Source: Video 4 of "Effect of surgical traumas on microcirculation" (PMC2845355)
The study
The authors observe live microcirculation in the deep fascia of patients having leg flap surgery for distal leg and foot defects (10 patients), and test what three common surgical manoeuvres (diathermy, crushing with microforceps, clamping) do to it. A thin, transparent fascial extension of the flap, still attached at its pedicle, is spread on a glass slide with corner stitches and viewed under a microscope.

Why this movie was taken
It belongs to the clamping part. Two non-crushing clamps are placed on the pedicle of the fascial flap, one from each side, each across half the width, while vessels distal to them are watched. The caption is only "Video 4"; the match comes from where the text cites it. Single colour view; no stain or fluorescent marker is described. The network observed in the study consists of arterioles, capillaries and venules. 10× lens, stated magnification ×160; no scale bar or clock. The frame interval, the moment of clamping relative to the first frame, and whether the film joins several shots are not stated. The printed name is an author's.

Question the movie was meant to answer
Does clamping the pedicle change the movement and appearance of blood in the fascial vessels, and if so how?

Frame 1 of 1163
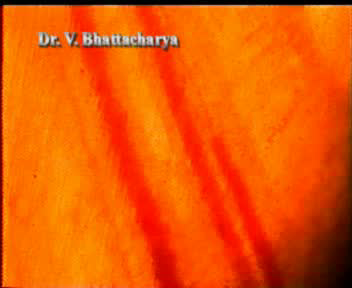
The deep fascia is a thin collagen sheet carrying its own network of arterioles, capillaries and venules, and here it still lives on a single supply line, the pedicle. Arterial pressure entering there normally drives red cells through the arterioles and capillaries, and venules return the blood by the same route. Clamping from both sides should therefore test both ends of the circuit: losing inflow removes the driving pressure, while compressing the veins blocks drainage. Either could slow, stall or reverse the red cells, and slow-moving blood tends to aggregate into visible clumps.

In this frame three roughly parallel vessels hold continuous, fairly even columns of blood, visible without stain because haemoglobin absorbs the transmitted light. The two narrower ones run close together and may be a paired arteriole and venule, though without flow direction I can't assign them. The shorter one fades out partway along, probably because it dips out of focus or into deeper tissue. Fainter, thin, beaded lines between them may be capillaries with red cells in file.

The vessels are thus filled, with no obvious gaps, clumps or leaked blood. A filled vessel may be flowing or stagnant, so one still cannot show whether the clamps are already on; movement in later frames must decide.

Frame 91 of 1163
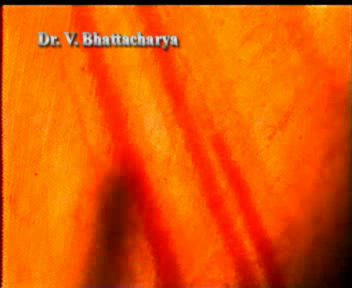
Blood is flowing through this fascia before anything touches it. Along the long vessel of the pair, alternating paler and darker streaks travel steadily toward its far end, away from the stretch where it runs beside the short vessel, at about half a lumen width per frame. They are probably red-cell-rich and plasma-rich stretches carried by the blood, since the tissue beside the vessel shows no such movement. The widest and the short vessel show no readable streaks; an even column can hide flow as well as its absence. Direction alone doesn't make the long vessel an arteriole or venule, because the pedicle's position isn't shown.

The three vessels keep their calibre, with no gap, clumping or leakage. The new dark, tapering shape is almost certainly not a biological event. It arrives abruptly over the widest vessel and then lies mainly beside it, with blurred edges crossing the wall. A clot or haemorrhage would not move sideways like this, so it is probably an instrument tip out of the focal plane.

The widest vessel remains filled on both sides of the tip and is not displaced or blanched, which argues against firm local compression. Flow in the neighbouring long vessel also argues against complete clamping at the pedicle up to about this point.

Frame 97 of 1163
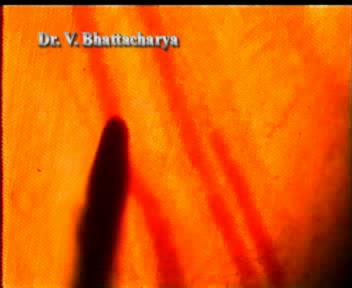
The widest vessel may now be under local mechanical load, since the instrument tip lies across it in sharp focus, meaning it has come down close to the plane of the fascia. The blood column narrows where it emerges from beside the instrument and regains width further along. The segment beyond the tip also looks slimmer and paler than before. Pressing on or tenting the thin sheet would do this by squeezing red cells out of the lumen or stretching the wall, within a few frames, which is too fast to need active smooth-muscle constriction. The evidence is modest: the neighbouring vessels also pale slightly, so some of the change may be exposure or tension across the whole sheet.

My earlier pointer reading is now less secure; this could be a clamp jaw or another instrument touching the tissue. The crossed segment is hidden, so occlusion can't be confirmed. Both neighbouring vessels remain continuously filled, and no leakage or clumping appears. These few frames are too short to show whether the long vessel's flow continues.

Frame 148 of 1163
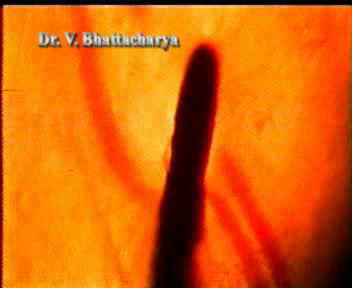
The fascia is now visibly deformed by the instrument. The widest vessel, nearly straight before, bows sideways and runs in under the shaft, so the thin collagen sheet is being dragged or indented, carrying its embedded vessels with it.

This follows a release: when the tip moved off the vessel, its column became broad and continuous again within a few frames, with no residual gap, clot or leak. That supports my reading of passive, reversible compression at the earlier contact, and argues against spasm or wall injury. Between contacts, streaks still run along the long vessel in the same direction and at about the same pace as before, so its supply was probably still open until shortly before this load.

Under the new load, the widest vessel narrows and pales as it reaches the shaft. The neighbouring long vessel has largely lost its visible column above the contact, where the tissue is also paler, while both narrow vessels stay filled on the far side. Red cells have probably been squeezed aside from the stretched segment, though tilt out of focus could also hide it. This is local loading, not evidence of pedicle clamping.

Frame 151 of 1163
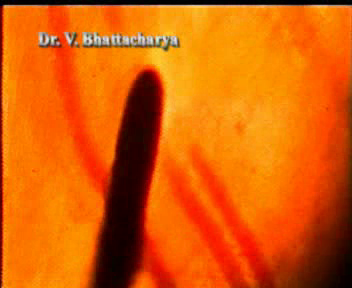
The fascia is partly springing back as the load eases or shifts. The instrument slides sideways farther than the tissue does, so it is slipping over the sheet as well as carrying it. The widest vessel loses most of its sharp bow, meets the shaft on a straighter course and reappears beyond it as a well-filled column. Its pale, narrowed stretch beside the shaft has deepened again, as expected if red cells re-enter a lumen when stretch or pressure falls. Partial refocusing of the sheet could add to this.

The neighbouring long vessel still fades near the shaft, but below that point it and the short vessel stay filled. Some of its missing course now lies under the instrument, so persistent emptying there is uncertain.

Recovery within three frames favours elastic collagen and compliant vessel walls over spasm. No leak or clot is visible. Refilling need not mean perfusion, since displaced blood can return passively, so pedicle flow remains unreadable.

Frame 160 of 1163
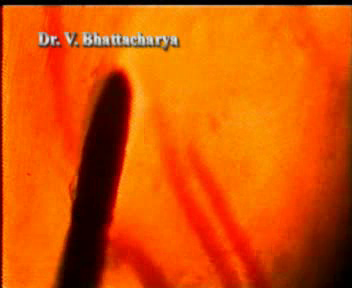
The fascia is being loaded again, so the spring-back I described was only a brief easing. As the shaft moves away from the paired vessels, it draws the widest vessel with it. Above the contact the vessel runs more steeply, and beyond the shaft it emerges in a hooked curve instead of its earlier straight course. The embedded vessel is bending with its collagen sheet.

Near the shaft the upper column fades strongly, then partly returns, consistent with red cells being displaced and re-entering as pressure changes, though defocus could contribute. The emerging end becomes darker: red cells may be packing at a kink, or the light may cross a tilted, folded segment. It moves with the vessel, so it isn't convincing evidence of clot or leakage.

The neighbouring long vessel shows a thin, tapering column higher up again, favouring reversible emptying or refocusing over lasting damage. Neither pedicle clamping nor flow can be inferred.

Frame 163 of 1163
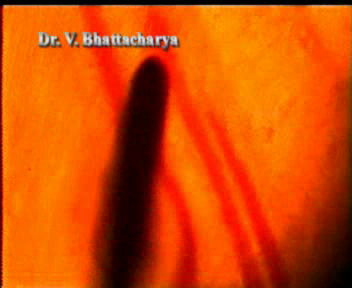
The fascia is recoiling as its load eases, and blood columns reappear along the stretched segments. The sheet moves back toward the paired vessels together with the instrument, but unevenly: tissue near the tip shifts farther than the far ends of the pair, so stored stretch is being released rather than the whole field simply sliding. The widest vessel's hook opens into a gentler curve, and its column is again broad up to the shaft. The neighbouring long vessel, faded above the contact three frames ago, is now continuous past the tip.

Such rapid return fits red cells re-entering compliant lumens as pressure drops, probably with some refocusing, since the shaft has blurred and may have lifted. It argues further against spasm or clot. The dark segment I noted at the kink is no longer there; similar darkening now affects all three vessels toward the edge of the field, favouring tilt or shading over packed cells. No leak is visible. Pedicle flow remains unreadable.

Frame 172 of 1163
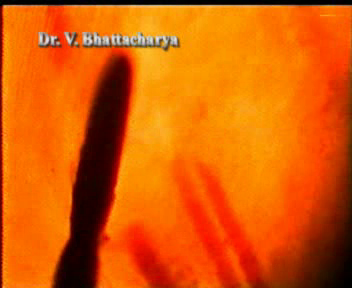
The instrument is now compressing a broad patch of fascia and all three vessels have blanched together, probably because red cells are being squeezed out along the lumens. The recoil was brief. The widest vessel first buckled to the far side of the shaft, then straightened as the shaft came into focus near the tissue plane. Within a couple of frames the long vessel faded beside the tip, and then every column was cut back to a blunt end set off from the shaft. In the last step, the widest vessel's column withdrew from the shaft, leaving a pale gap.

A small dark landmark in the sheet stays visible inside the pale zone as it is dragged along, so defocus alone is an unlikely explanation. Such simultaneous emptying fits pressure better than spasm. The tiny dark spot beside the shaft may be residual blood; a minor leak can't be excluded. The outer columns remain filled. This is direct local compression, so it still doesn't show the effect of pedicle clamping.

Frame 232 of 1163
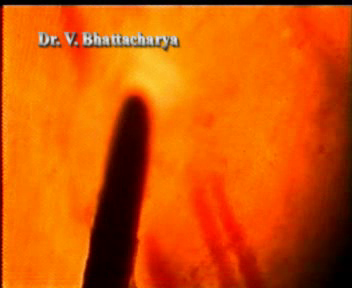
Blood stays excluded from the pressed stretch of fascia, so the instrument's load still exceeds the pressure available to refill these lumens. As the tip slides back, the pallor contracts from a broad patch to a brighter spot just ahead of it. The upper part of the widest vessel regains a longer column, and the upper segment of the neighbouring long vessel reappears as a short stub. When the tip advances again, both fade. This tracking in both directions fits pressure-dependent filling, although tilt and focus probably contribute.

Beyond the contact, the paired vessels remain filled but cut off. Their ends shift and bow roughly with the small landmark, which moves much less than the tip, so the instrument is mostly slipping over the sheet. The streaks that ran along the long vessel before loading can no longer be detected in its cut-off column, so that blood is probably stagnant behind the block, although softer focus could hide slow movement.

The dark spot I treated as possible residual blood or a leak travels with the shaft, so it is probably material on the instrument. Since the block is local, this still says nothing about the pedicle.

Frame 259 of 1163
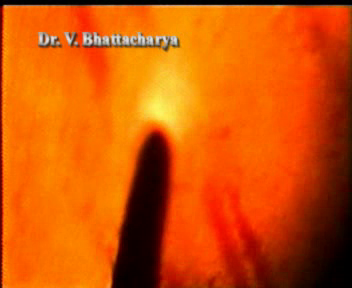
The blood-free stretch of fascia persists, and most of the change is the sheet being carried with the instrument. The small landmark, the paired vessels and the upper part of the widest vessel all shift sideways by a similar amount as the tip draws back. The upper column seems to reach further, but its end moves about as far as the landmark, so this is mainly displacement, perhaps with slight refilling or refocusing. The pair's blunt ends also keep nearly the same distance from the landmark, so red cells have not clearly re-entered the gap despite partial withdrawal. Pressure from the shaft or stretch probably still holds those lumens closed, though stalled inflow could contribute.

The bright patch ahead of the tip first dims, then intensifies during withdrawal. I earlier read its changes as pallor, but it covers no visible vessel and more likely reflects thinned tissue, or light bent by the indented surface or fluid. No new leak or clot is evident, and pedicle flow remains unreadable.

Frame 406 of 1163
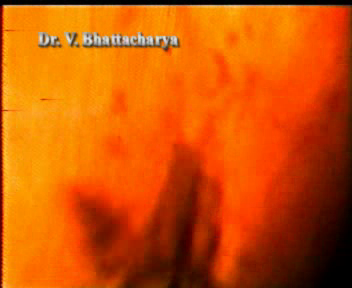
The loaded fascia loses its blood columns in steps, and this time they do not come back. Beside the shaft, the long vessel's column and the lower stub of the widest vessel vanish together within about two frames (between 315 and 317), while the short vessel alongside stays sharp. Defocus should have blurred both partners, so the lumens were probably emptied or collapsed. Earlier losses reversed when the load eased; this one persists although the tip then draws back. The widest vessel's upper column goes too as the tip advances at about 379.

From about 387 the system changes in kind: clear-centred, dark-rimmed bubbles appear along the shaft and grow within some ten frames, while the short vessel's column retreats and disappears. Such fast-growing bubbles are gas. Steam from tissue fluid boiling at a heated electrode would do this (in electrosurgery, contact tissue reaches 100°C and makes steam, PMC11569438), and heat coagulation would also explain lasting vessel loss. Air drawn in as the instrument lifts out of the fluid film is the alternative; no current or smoke is visible, so heating is a guess.

In the current frame the instrument is leaving as blurred, partly see-through shapes, and the scattered patches are probably bubbles out of focus. No pedicle effect can be inferred.

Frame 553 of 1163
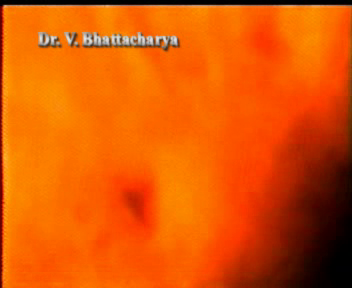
The instrument has gone, leaving gas bubbles over the fascia and no resolved blood column. As focus improves, the scattered spots and the irregular clump prove to be separate and packed rings, dark-rimmed and clear-centred and of several sizes. They look like the bubbles that grew along the shaft just before, and appear as it withdraws, so shed cells or aggregated blood are unlikely.

The clump moves steadily, and a small curved chain well away from it keeps pace, so both are being carried with a sheet or fluid film, not transported by blood flow. A few tiny rings barely move over the same period and so probably lie in another layer, or on the glass or optics. The clump holds its form without visibly capturing neighbours.

Finally everything blurs together, and the clump's apparent shrinkage is best read as defocus. The three vessels that filled the opening view can't be recognised here: they may have been emptied or coagulated, lie under another focal plane, or have moved out of the field. Neither continuing nor arrested circulation is shown, and no clamping effect can be inferred.

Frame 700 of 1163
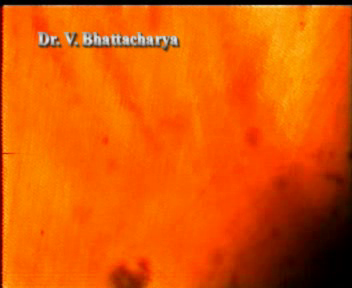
The fascia is probably beginning to show its deeper layer again, though no clear blood column has returned and flow is still unreadable. When the focus leaves the bubbles, faint oblique bands and fine striations sharpen behind them. The striations suggest collagen bundles, and the bands could be blood-filled vessels or folds.

Each time the bubbles come into focus, they show as dark-rimmed rings with clear centres and quite different sizes, and the clump is again a pack of rings. Having formed around the instrument within a few frames, they are much more likely gas in a fluid film over the sheet than cells or fat, since red cells would be uniform and fat would not appear so fast.

Scattered rings, clump and bands shift together in nearly the same direction, most slowly at the end, so the preparation is drifting or being repositioned rather than carrying particles by flow. The clump returns intact, confirming that its shrinkage was defocus. Nothing here shows a response to clamping.

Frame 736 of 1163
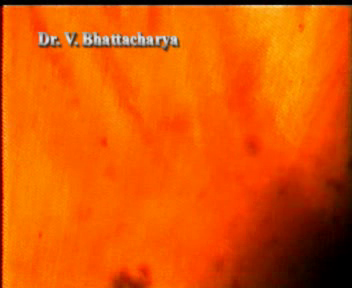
The fascia shifts and mostly springs back while overlying material slips across it; no response of the circulation is visible. Midway, the oblique bands, small dots, rings and clump all shift together away from the bands' upper ends. By the current frame the bands and dots have nearly returned, whereas the clump, the blurred ring and the spots along the dark mass keep part of their displacement.

The return probably reflects elastic recoil or a small movement of patient or slide. The leftover offset suggests that the rings ride in a separate fluid or fat-bearing film, so my earlier note that rings and bands move together needs qualifying: their movement is only partly shared.

The dark mass keeps its form and shifts with its spots, so it is more likely thick or folded tissue, or an instrument, than a spreading bleed. The bands are marginally clearer but show no continuous column or moving cells, so neither arrested flow nor a clamping effect can be inferred.

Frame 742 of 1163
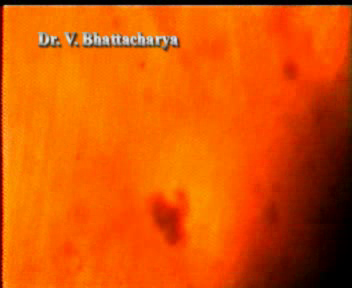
The fascia and everything lying on it are being carried along as one piece, most likely because the slide or flap was repositioned, so no circulatory response shows here. The oblique bands, the diffuse patch between them, the tiny dots, the blurred ring, the clump and the border of the dark mass all shift by nearly the same distance in the same direction, and the movement has not yet ended. Red cells or particles moved by blood would follow vessel courses at differing speeds, so flow cannot explain this. Nor is there any clear stretching or recoil this time.

The slip I described in the last interval is not seen here: the rings now keep their place relative to the bands, so any separate film is moving with the sheet. The clump, now wholly in view, keeps its notched outline, so it is neither dispersing nor visibly gathering material. The dark mass seems to spread only because it is carried further into view. The vessel-like bands have largely left the field, so pedicle flow still can't be judged.

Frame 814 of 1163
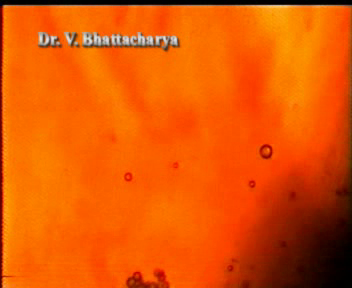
The fascia and its overlying bubbles are still being carried as one preparation, first one way and then a longer way back, which returns the vessel-like bands to the field; no circulatory response shows. The bands, the patch between them, the small dot and the dark-rimmed ring keep their relative positions through these moves, so the film seems firmly coupled to the sheet and none of this is particle flow.

Partway through, focus reaches the deeper layer. The bands then look darker, with irregular, slightly beaded edges, beside finely striated tissue that is probably collagen. This strengthens the case for blood-filled vessels over folds, perhaps with uneven columns, but no moving cells or clear walls settle it.

Focus then passes to the upper layer: the blurred spot becomes a clear-centred ring, and the clump resolves into rings again, still the gas bubbles left by the instrument and apparently not dissolving. The bands soften at the same moment, so this is defocus, not emptying, and no clamping effect can be read.

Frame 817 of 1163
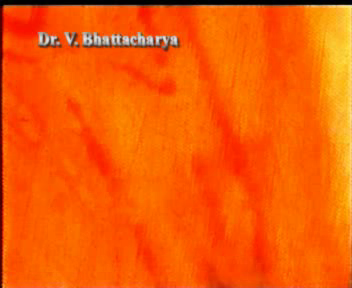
The fascia now shows a vascular network whose blood lies in uneven, interrupted segments, but this is a jump to a neighbouring field rather than a rapid vascular response. The rings, the clump and the dark mass are all replaced at once within a single frame, after only a slight shared drift. Where the two views overlap, the lower ends of the new vessels and the pale strip beside them line up with the oblique bands seen before, so this is probably the same sheet a little further along, and those bands were blood-filled vessels rather than folds. How much time passed at the jump is unknown.

Here the fine parallel striations, probably collagen bundles, are in focus, and the vessels among them swell and taper. One seems to divide around a pale island of tissue. Another breaks into a spindle-shaped column and a separate lower segment, and a short branch ends in a rounded, darker tip. Stagnant, clumped red cells with plasma gaps between them could produce this, as expected where flow has slowed, but so could vessels dipping out of the focal plane or uneven compression.

The segments keep their form and place over the two adjacent frames available, too short a span to show arrest. Without a matched view before clamping, the pattern can't yet be credited to the clamps.

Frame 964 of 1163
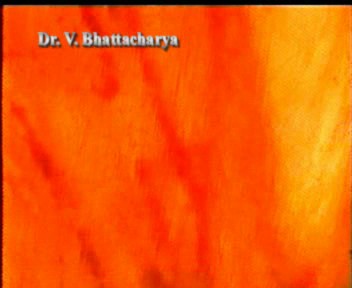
Blood in one fascial vessel is broken into red-cell clumps separated by paler gaps, and these travel along the lumen, the first intravascular movement seen in this field. The vessel descends to a hairpin-like bend, where it meets a thinner, fainter limb. While the sheet lies nearly still, the bend, thin limb and a nearby dot hold their places, yet clumps and gaps slide steadily down the descending limb, at roughly a tenth of a lumen width per frame. One long pale gap can be followed from high in the descending limb (about 895) to the bend (about 943), and then on into the thin limb, which therefore fades. Flow is thus one-way, from the descending limb round into the thin one, with no reversal. Tissue drift or defocus would not carry a gap along a curved vessel.

I earlier described a short branch with a rounded tip; it is more likely this bend. The forked vessel mainly shifts with the sheet and keeps its form, so its blood could be stagnant or evenly flowing.

Aggregated red cells creeping at low flow probably explain the pattern. If magnification is unchanged, the clumps move at about a fifth of the pace of the streaks in the long vessel at the start, but that is a different vessel, so slowing by clamping remains unproven.

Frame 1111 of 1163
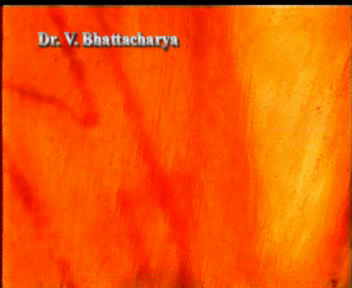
Blood is still moving one way through the hairpin vessel as separate red-cell columns and gaps, and both limbs now clearly belong to one channel. After the sheet is carried away and brought back, a dark column fills the descending limb, while the bend is nearly empty and the other limb holds only a short fragment moving away. The column then rounds the bend (about 1025) and its front runs out along the other limb; a new gap follows down the descending limb, passes the bend at about 1060 and crosses the other limb by about 1085. Finally the bend holds a dense, rounded clump beside a segmented descending limb. The limb I called thin and faint is variably filled, since it sometimes darkens almost as much as its partner.

Gaps cross that second limb two to three times faster than they move in the descending one, and its column is about three-quarters as wide. Blood passing from a wider to a narrower tube must speed up, so this fits one continuous stream rather than clumps sticking and breaking free.

The spindle-shaped column and forked vessel keep their forms, so they could be stagnant or evenly flowing. Slow one-way flow with red-cell aggregation fits low driving pressure, as partial pedicle clamping could cause, but the moment of clamping is unknown, so cause is unproven.

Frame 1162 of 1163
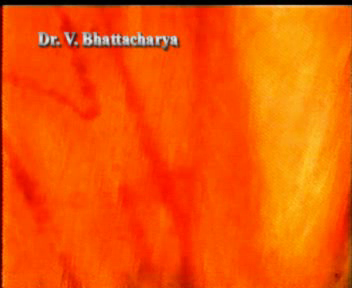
Blood in the hairpin vessel is still moving at the end of the film, so flow there has not visibly stopped. The dense clump at the bend gives way to a more continuous column, then the bend pales while blood remains in both limbs. Next the descending column reaches into the bend with a pale gap beyond it, then filling continues round the bend, and finally the far limb holds a darker segment close to it while the descending limb is beaded again. The pale gap itself can be followed out along the far limb from about 1139 to the end, so blood keeps the same direction as before, descending limb to far limb, at about the same pace there, with no sign of reversal. Focus softens midway, but this passage occurs with fairly sharp collagen striations.

The forked vessel and spindle-shaped column mainly drift with the sheet, so their flow remains unreadable. Slow, segmented flow with red-cell aggregation fits reduced driving pressure or impeded drainage under the clamps, but heat or handling of the same sheet earlier in the film could do it too. Without a matched view before clamping, the film cannot prove the clamps caused it.

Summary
The deep fascia is a thin collagen sheet whose arterioles, capillaries and venules here depend on one pedicle for inflow and drainage. Haemoglobin makes the blood columns visible without stain. Times are frame numbers, because no interval is given.

At the start three vessels hold even columns, and blood is flowing: streaks run one way along the long vessel of the pair, at least until the instrument arrives and probably again at 127 to 141. From about 97 to 259 an instrument presses and drags the sheet. The vessels lose their columns near the contact and at first refill when the load eases (151, 163), which fits passive compression; by 172 all three have blanched.

Between 315 and 317 the long vessel and the lower part of the widest one empty abruptly and do not refill. From 387 to 401 gas bubbles grow along the shaft while the short vessel's column retreats and disappears. The bubbles then lie over the sheet until 814, moving largely with it.

At 817 the film jumps to a neighbouring field that overlaps the previous one. In a hairpin vessel, red-cell clumps and pale gaps travel steadily from the descending limb round the bend into the other limb until the end.

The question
The movie answers this only partly. Frames 817 to 1162 show what clamping could plausibly produce: slow, segmented but one-way flow, with clumps moving about a tenth of a lumen width per frame in the descending limb. Flow neither stops nor visibly reverses there. If magnification is unchanged, that is about a fifth of the pace in the long vessel at the start.

It is not a matched comparison, since the vessels differ. The clamps are never identifiable, and the emptying at 97 to 401 happens at the instrument. The bubbles suggest a heated electrode, as in the study's diathermy part, although air drawn in as the instrument lifted away is possible. The film therefore doesn't prove that clamping caused the slow flow; earlier handling or heat is an alternative.

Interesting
First, the vessel loss changes character: reversible under pressure up to 163, persistent after 317 and followed by bubbles. I am confident of the sequence and unsure of the cause. Heating could coagulate blood and collagen; sustained pressure could simply hold lumens shut. Recording electrode current and tissue temperature, and watching the same vessels afterwards, would separate these.

Second, gaps cross the hairpin's narrower limb two to three times faster than the wider one. This fits one continuous stream, so clumps pass through rather than lodging at the bend. I am fairly confident; calibrated line scans in both limbs would test it. Following the same clumps before and during clamping would show whether slowing creates them.

Third, the nearby forked vessel and spindle-shaped column show no moving contrast while the hairpin flows (817 to 1162). They may be stagnant, but an even column can flow invisibly. Labelled red cells in each branch would decide.

